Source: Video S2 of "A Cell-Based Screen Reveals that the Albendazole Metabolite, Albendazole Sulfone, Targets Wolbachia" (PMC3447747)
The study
The authors made a Drosophila cell line, JW18, from embryos carrying the intracellular bacterium Wolbachia, and used it to screen chemical libraries for compounds that change the amount of Wolbachia in the cells. Follow-up tests used fly oocytes and the nematode Brugia malayi.

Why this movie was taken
It is part of the basic description of the cell line, before the screen; no test compound is described for it. Living JW18 cells express Jupiter-GFP, which labels host microtubules (thin filamentous lines). Wolbachia are stained with Syto-11 and appear as short, bright green rods. Both signals are in the same green channel. Single panel, confocal, 100× magnification with 2.75× zoom, 25°C culture; one image every 5 s, 80 images over 400 s (the file has 79 frames), played at 40× real time. No scale bar or clock is given. The caption title mentions mitotic cells but the text cites the movie for interphase cells, so the cell-cycle stage is unsure.

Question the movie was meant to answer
How do Wolbachia behave over time inside living host cells, and how does this relate to the host microtubules?

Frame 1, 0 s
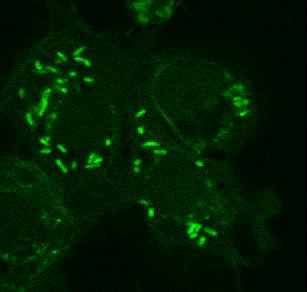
JW18 is a *Drosophila* line whose cells carry Wolbachia, bacteria that live in the cytoplasm inside a host-derived membrane and multiply along with their host. Wolbachia have no flagella, so any directed travel probably depends on host machinery. In fly oocytes, dynein and kinesin-1 are known to move or position them along microtubules. The movie asks whether the bacteria move in these cultured cells, and whether they do so along the tracks that Jupiter-GFP marks.

At the start, infection is uneven between cells. One cell holds some two dozen Syto-11-stained rods in a broad arc around a dim, bacteria-free interior, probably the nucleus. Its neighbours carry fewer rods, some single and some clumped, and the cell at lower left shows only small specks in this plane. Some rods lie end to end, or look long or pinched, which could mean division or just chance contact.

The clearest microtubule bundle curves around a rounded, dim region, perhaps a nucleus, with bacteria clustered across from it. Elsewhere the network is faint, and most rods have no resolvable filament beside them. No spindle is visible, which fits interphase but does not prove it. A single frame cannot show movement.

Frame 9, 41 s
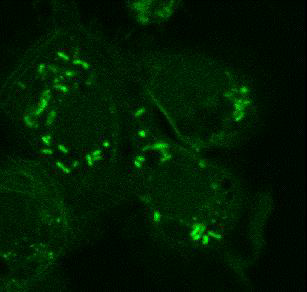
The Wolbachia are mobile but mostly confined: over 41 s nearly all of them pivot and jostle within about a rod length, and the arc around the presumed nucleus of the heavily infected cell keeps its shape. At the arc's lower edge, a tight clump loosens into separate rods by 26 s, then regroups with one rod turned upright, so its members are not firmly stuck together. Several rods in the upper arc dim while neighbours stay bright, probably tilting or leaving the focal plane.

The best candidate for directed movement is a bacterium at the central cell's outer edge. It advances a little over one rod length along that edge by 31 s and dims, then a fainter spot lies back near its starting place at 41 s, either the same bacterium returning or another entering focus. A thin Jupiter-GFP line runs parallel to its path, about half a rod length outside it, so a motor could be pulling it. In the same cell, a rod advances toward its neighbour until their signals merge, with no filament clearly beneath. The bacteria at that cell's far end shift together by less than half a rod length, so the cell or its cytoplasm is probably moving a little too. The microtubule bundle persists, though its upper curve fades, probably by bending out of plane or remodelling.

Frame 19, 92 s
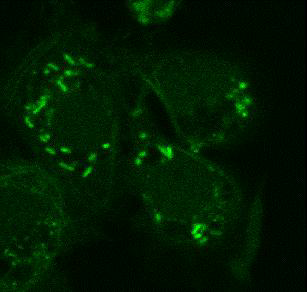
One Wolbachia in the central cell now shuttles back and forth along the cell edge, on a thin Jupiter-GFP line. It moves about three quarters of a rod length away from its neighbours by 67 s, returns by 77 s, and goes out again by 82-87 s, each time following the line. Opposing motors on one track would explain this, but a tether or jostling in a narrow space along the edge could look similar, and the bacterium is dim and fading.

Most other bacteria only change neighbours, as expected if host cytoplasm jostles them or motors give brief tugs. In the heavily infected cell, the clump at the arc's lower edge separates by 56 s and this time stays apart, its outer rod edging away from the presumed nucleus. In the upper arc, two rods lie end to end around 67 s but are separate by 92 s, so such pairs need not be dividing cells. In the central cell, the rod that had advanced makes no sustained run: its faint trailing part disappears and the bacteria gather into a compact wedge.

The neighbouring cell's Jupiter-GFP bundle spreads at its upper end and loses about half its contrast, probably from microtubules separating or shifting in depth. It now borders a widening dark gap between cells, so it probably follows the cell edge rather than a nucleus. No rod clearly moves along this bundle.

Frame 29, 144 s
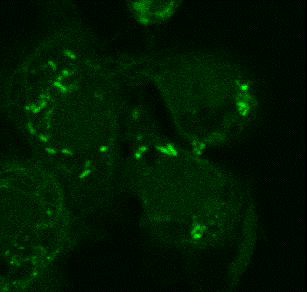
The Wolbachia still turn and regroup in place, and none makes a sustained run. In the heavily infected cell, two rods at the top of the arc lean together by 108 s, then one fades. At the lower edge, two separate rods line up end to end by about 118-128 s and look like one long bacterium, again showing that such pairs can form without division. The rod near the cell's inner border swings upright and blurs by 133 s and is flat again by 144 s, more like jostling or brief tugs than steady transport.

The outer rod that had edged away stays put and in view, while the rod beside it on the lower arc fades almost in place, so that one probably sank out of plane. In the central cell, the bacterium that had shuttled along the edge fades out by about 108 s, and the wedge spreads into a flatter stack. Near the opposite end, single bacteria disappear but a compact clump remains. Jupiter-GFP along that cell's edge fades as well, while the diffuse signal inside does not, so a depth shift is likelier than bacterial loss, though some local microtubule loss cannot be excluded. Faint filaments now show between the upper cells, without rods clearly following them.

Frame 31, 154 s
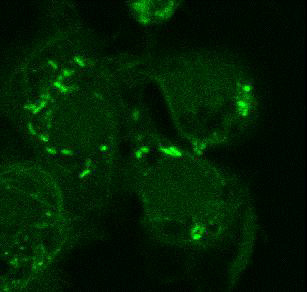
One Wolbachia in the heavily infected cell makes a quick step, but it looks like half of a back-and-forth movement. The rod at the top of the arc had drifted outward about half a rod length between 139 and 144 s; it now comes back past its earlier place, shifting most of a rod length in 10 s, roughly along its own long axis and toward the neighbouring cell. The bacteria just below it barely move. Bulk flow or whole-cell drift should have carried those neighbours too, so a brief motor pull is plausible. Still, no Jupiter-GFP filament is resolved beneath it, and rocking on a loose tether could look similar. A single step is not a sustained run.

In the central cell, the bacterial stack shifts slightly and its rods come closer to parallel, consistent with continued local jostling.

Jupiter-GFP looks brighter in every cell by 154 s, diffuse cytoplasm and edges alike, by nearly 1.4-fold at once. So uniform a jump points to a change in illumination or detection rather than new microtubules, and the edge filaments gain little or no contrast over the cytoplasm around them. It therefore does not settle why some filaments had faded earlier.

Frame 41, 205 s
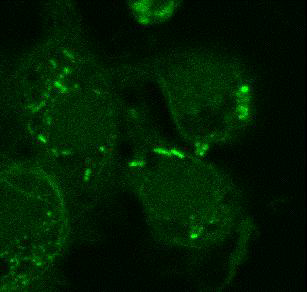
The Wolbachia now show small, reversible movements rather than one-way transport. In the heavily infected cell, the rod that had stepped toward its neighbour turns back after 159 s, is again where it was at 144 s by 174 s, about a rod length away, and stays there to 205 s, while the bacteria below it hold their places. This further weakens the case for a sustained run; opposing motors could reverse a bacterium, but so could jostling on a loose tether. A lower rod swings upright between 179 and 190 s.

In the central cell, the stack opens until two rods lie nearly end to end by 205 s, as if they slid past each other. Beside it, a bent pair straightens by about 185-190 s, then moves most of a rod length away from the stack and lies flat, behaving as one unit. The two may be joined, perhaps as a late division stage, but no separation is seen.

Jupiter-GFP sharpens around the lower-left cell's rim while many arc rods dim, so focus probably differs between cells. No filament clearly underlies the moving rods.

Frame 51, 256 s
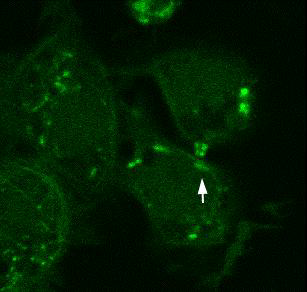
One Wolbachia in the central cell now makes the movie's first sustained run, probably hauled by a host motor along microtubules. It first backs over its end-to-end partner by about half a rod length up to 226 s. It then reverses, pulls free and travels about two and a half rod lengths along the cell's edge by 256 s, always away from the partner. The pull is uneven: some three quarters of a rod length in the first 5 s, a slower stretch to 246 s, then about one rod length in 10 s, as if a tether or crowding gave way. The arrow added to the movie marks this bacterium.

A thin Jupiter-GFP line already lies ahead of it at 215 s, and the rod follows that line's curve, lengthwise. This is the same edge along which a dimmer bacterium shuttled at 46-87 s. During the run the partner and the bent pair in the same cell shift by no more than about a quarter of a rod length, which argues against bulk flow or cell drift. Kinesin or dynein could be responsible, since microtubule polarity is not shown, and an actin-based pull along the cortex remains possible.

The rod dims by 256 s, probably dipping out of focus. Elsewhere, bacteria mainly tilt in place, so transport is the exception.

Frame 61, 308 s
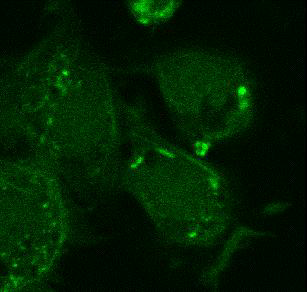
The travelling Wolbachium keeps to its microtubule track around a bend in the central cell, then its steady run gives way to back-and-forth movement. From 256 to 282 s it covers about one and a half more rod lengths and swings to follow the cell's curving edge, with the fastest step between 267 and 272 s. It then slips back by about half a rod length by 287 s and stays there, blurred, to 298 s. By 303 s it has jumped forward again to slightly beyond its earlier farthest point.

A Jupiter-GFP bundle now shows along the stretch it has covered, lined up with its path and close to its old partner, which strengthens the microtubule explanation. The slip and recovery could come from opposing motors, a detached motor or a tether; the blur makes tilting out of focus partly responsible.

The partner aligns with the bundle and creeps the same way too, by roughly two thirds of a rod length between 262 and 308 s, while the bent pair in the same cell moves far less. Slow transport of the partner along the same bundle is possible. Slight local drift may also contribute, but cannot explain the whole run. Elsewhere, arc bacteria mostly dim in place.

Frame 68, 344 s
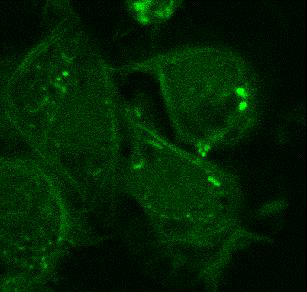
The travelling Wolbachium has stopped and now pivots on the spot, as if its motors had let go or were opposed, or it had been tethered or crowded at the bend. Its centre barely moves over 36 s, while it turns from upright to slanted by 328 s, ending nearly parallel to the bundle but inside it, and sharpens by 333 s.

Its old partner slides the other way, lengthwise, by about half a rod length between 313 and 328 s. By 344 s it appears about a full rod length back, though part of that comes after a change of focal plane and it now looks as thin and dim as a filament. This reversal argues against steady flow along the edge. Opposing motors, or loss of a tether, could explain it, though the partner now appears beside the main bundle rather than clearly on it. The nearby bent pair only rotates, flat, upright and flat again.

Jupiter-GFP sharpens along the edges of several cells between 328 and 333 s, too simultaneous for new microtubule growth, so focus probably shifted. These long peripheral bundles, with no spindle visible, fit interphase. The same shift probably hides a bacterium at the central cell's far end.

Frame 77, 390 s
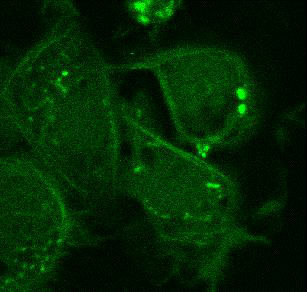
The travelling Wolbachium does not resume its run and lies clear of its track. At 344 s it already sat roughly three quarters of a rod length inside the Jupiter-GFP bundle. It holds its slant and place until about 374 s, then swings to nearly flat by 390 s, shifting a fraction of a rod length inward so that the gap grows to about one rod length. It now lies at an angle to the bundle, which has sharpened along the cell edge beside it. Loss of motor contact could explain this, but fine filaments too faint to resolve could still hold it, and the focal plane differs from that of the run.

The old partner seems to edge a little farther back by 369 s, then fades. By 379 s a thin filament joins the main bundle at that spot. The partner may have been on this side branch before tilting or leaving focus, but at the end its dim outline is hard to tell from the filament itself.

The renewed arrow points at the bundle, which persists with no bacterium clearly running along it. Bacteria in neighbouring cells stay put. Microtubules thus seem to permit occasional transport, while most Wolbachia remain locally confined.

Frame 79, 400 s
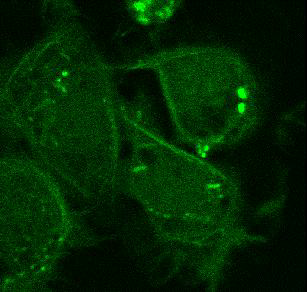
The Wolbachium that made the long run ends the movie parked. Over these 10 s its centre barely moves and it rocks only slightly, from a gentle slope to flat or just past it. It stays inside the cell, about one rod length clear of the Jupiter-GFP bundle along the edge. This supports the idea that it came off that track, though a fine filament or tether could still hold it.

At the opposite end of the central cell, the bent pair, foreshortened to a short bright spot at 390 s, lengthens again into a full rod shape. It probably tipped flat into the focal plane, as it has done repeatedly, rather than grew, as 10 s is far too short for growth. The clusters in the neighbouring cell keep their places.

The bundle narrows into a crisp line as filaments at the central cell's lower end also change in sharpness, so focus probably changed slightly. The microtubule track thus outlasts the run: it may permit transport, but is not sufficient to keep a bacterium moving.

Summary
JW18 cells carry Wolbachia in their cytoplasm, each bacterium enclosed in host membrane. The bacteria have no flagella, so directed travel probably depends on host motors and microtubules. At 0 s infection is uneven between cells, and one cell holds an arc of some two dozen rods around its presumed nucleus. Up to about 205 s most bacteria tilt, regroup and jostle within about a rod length. One bacterium at the central cell's edge shuttles back and forth by about a rod length until it fades near 100 s, and a step in the heavily infected cell at 154 s is undone by 174 s.

In the central cell, one of two end-to-end rods then backs over its partner and pulls away from 226 s. It travels roughly four rod lengths by 282 s, lengthwise along a curved Jupiter-GFP line. It slips back about half a rod length, recovers by 303 s, pivots almost in place until 344 s, and is parked off the bundle at 400 s. Its partner creeps the same way, then reverses.

The heavily infected cell's visible rods fall from about 24 to a handful while bacteria elsewhere stay bright, so focus drift, perhaps with bleaching, is likelier than bacterial loss. A uniform brightening of all cells at 154 s is probably an imaging change; the shift at 328-333 s is a real change of focus. No spindle is seen, which fits interphase.

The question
The movie answers partly. It clearly shows that Wolbachia inside living cells mostly stay local, with rare directed travel. The run from 226 to 282 s is the main evidence: the rod follows a filament visible ahead of it at 215 s, and the bundle lies along its path by 308 s. The bacterium that shuttled at 46-87 s kept to a filament on the same edge, so this track may be used in both directions. Bacteria in the same cell barely shift during the first part of the run, which argues against bulk flow. The 344-400 s frames show the bundle persisting while the bacterium stays parked, so a track alone is not enough.

One run and one shuttling bacterium cannot establish that microtubules are required. They also cannot identify the motor, give track polarity or exclude actin. Known work makes both motors plausible: in fly oocytes dynein, then kinesin, carries Wolbachia along microtubules (PMC6110520). Single-plane imaging hides other movements and faint filaments, and repeated frames make the speeds uncertain by about a tenth.

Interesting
1. The travelling bacterium leaves an end-to-end partner, which later slides the opposite way (from 313 s). They look like recently divided sisters, but the two seem to come from rods lying separately at 0 s that gathered into a stack and slid end to end only by about 200 s. Contact by chance is therefore likelier than division during the movie; identity within the stack is only fairly certain. Tracking pairs with a division marker, and then motor knockdown, would test this.

2. The neighbouring cell's bacteria opposite the main bundle start as a loose group of about six spots and appear as two bright ones from about 231 s to the end. They may gather in a shared vacuole or at an organelle, or some may leave focus. That fewer spots are visible is certain, gathering and anchoring are guesses. Markers for vacuole membrane, ER, Golgi and centrosome, with 3D imaging, would help.

3. A thin strand containing Jupiter-GFP joins the heavily infected cell to its upper neighbour, clearest at 344-400 s. It could be a leftover division bridge, or a protrusion that merely touches, and no bacterium is seen crossing. Confidence in continuity is low. A midbody marker and photoactivated cytoplasmic GFP would show whether the cells are connected.

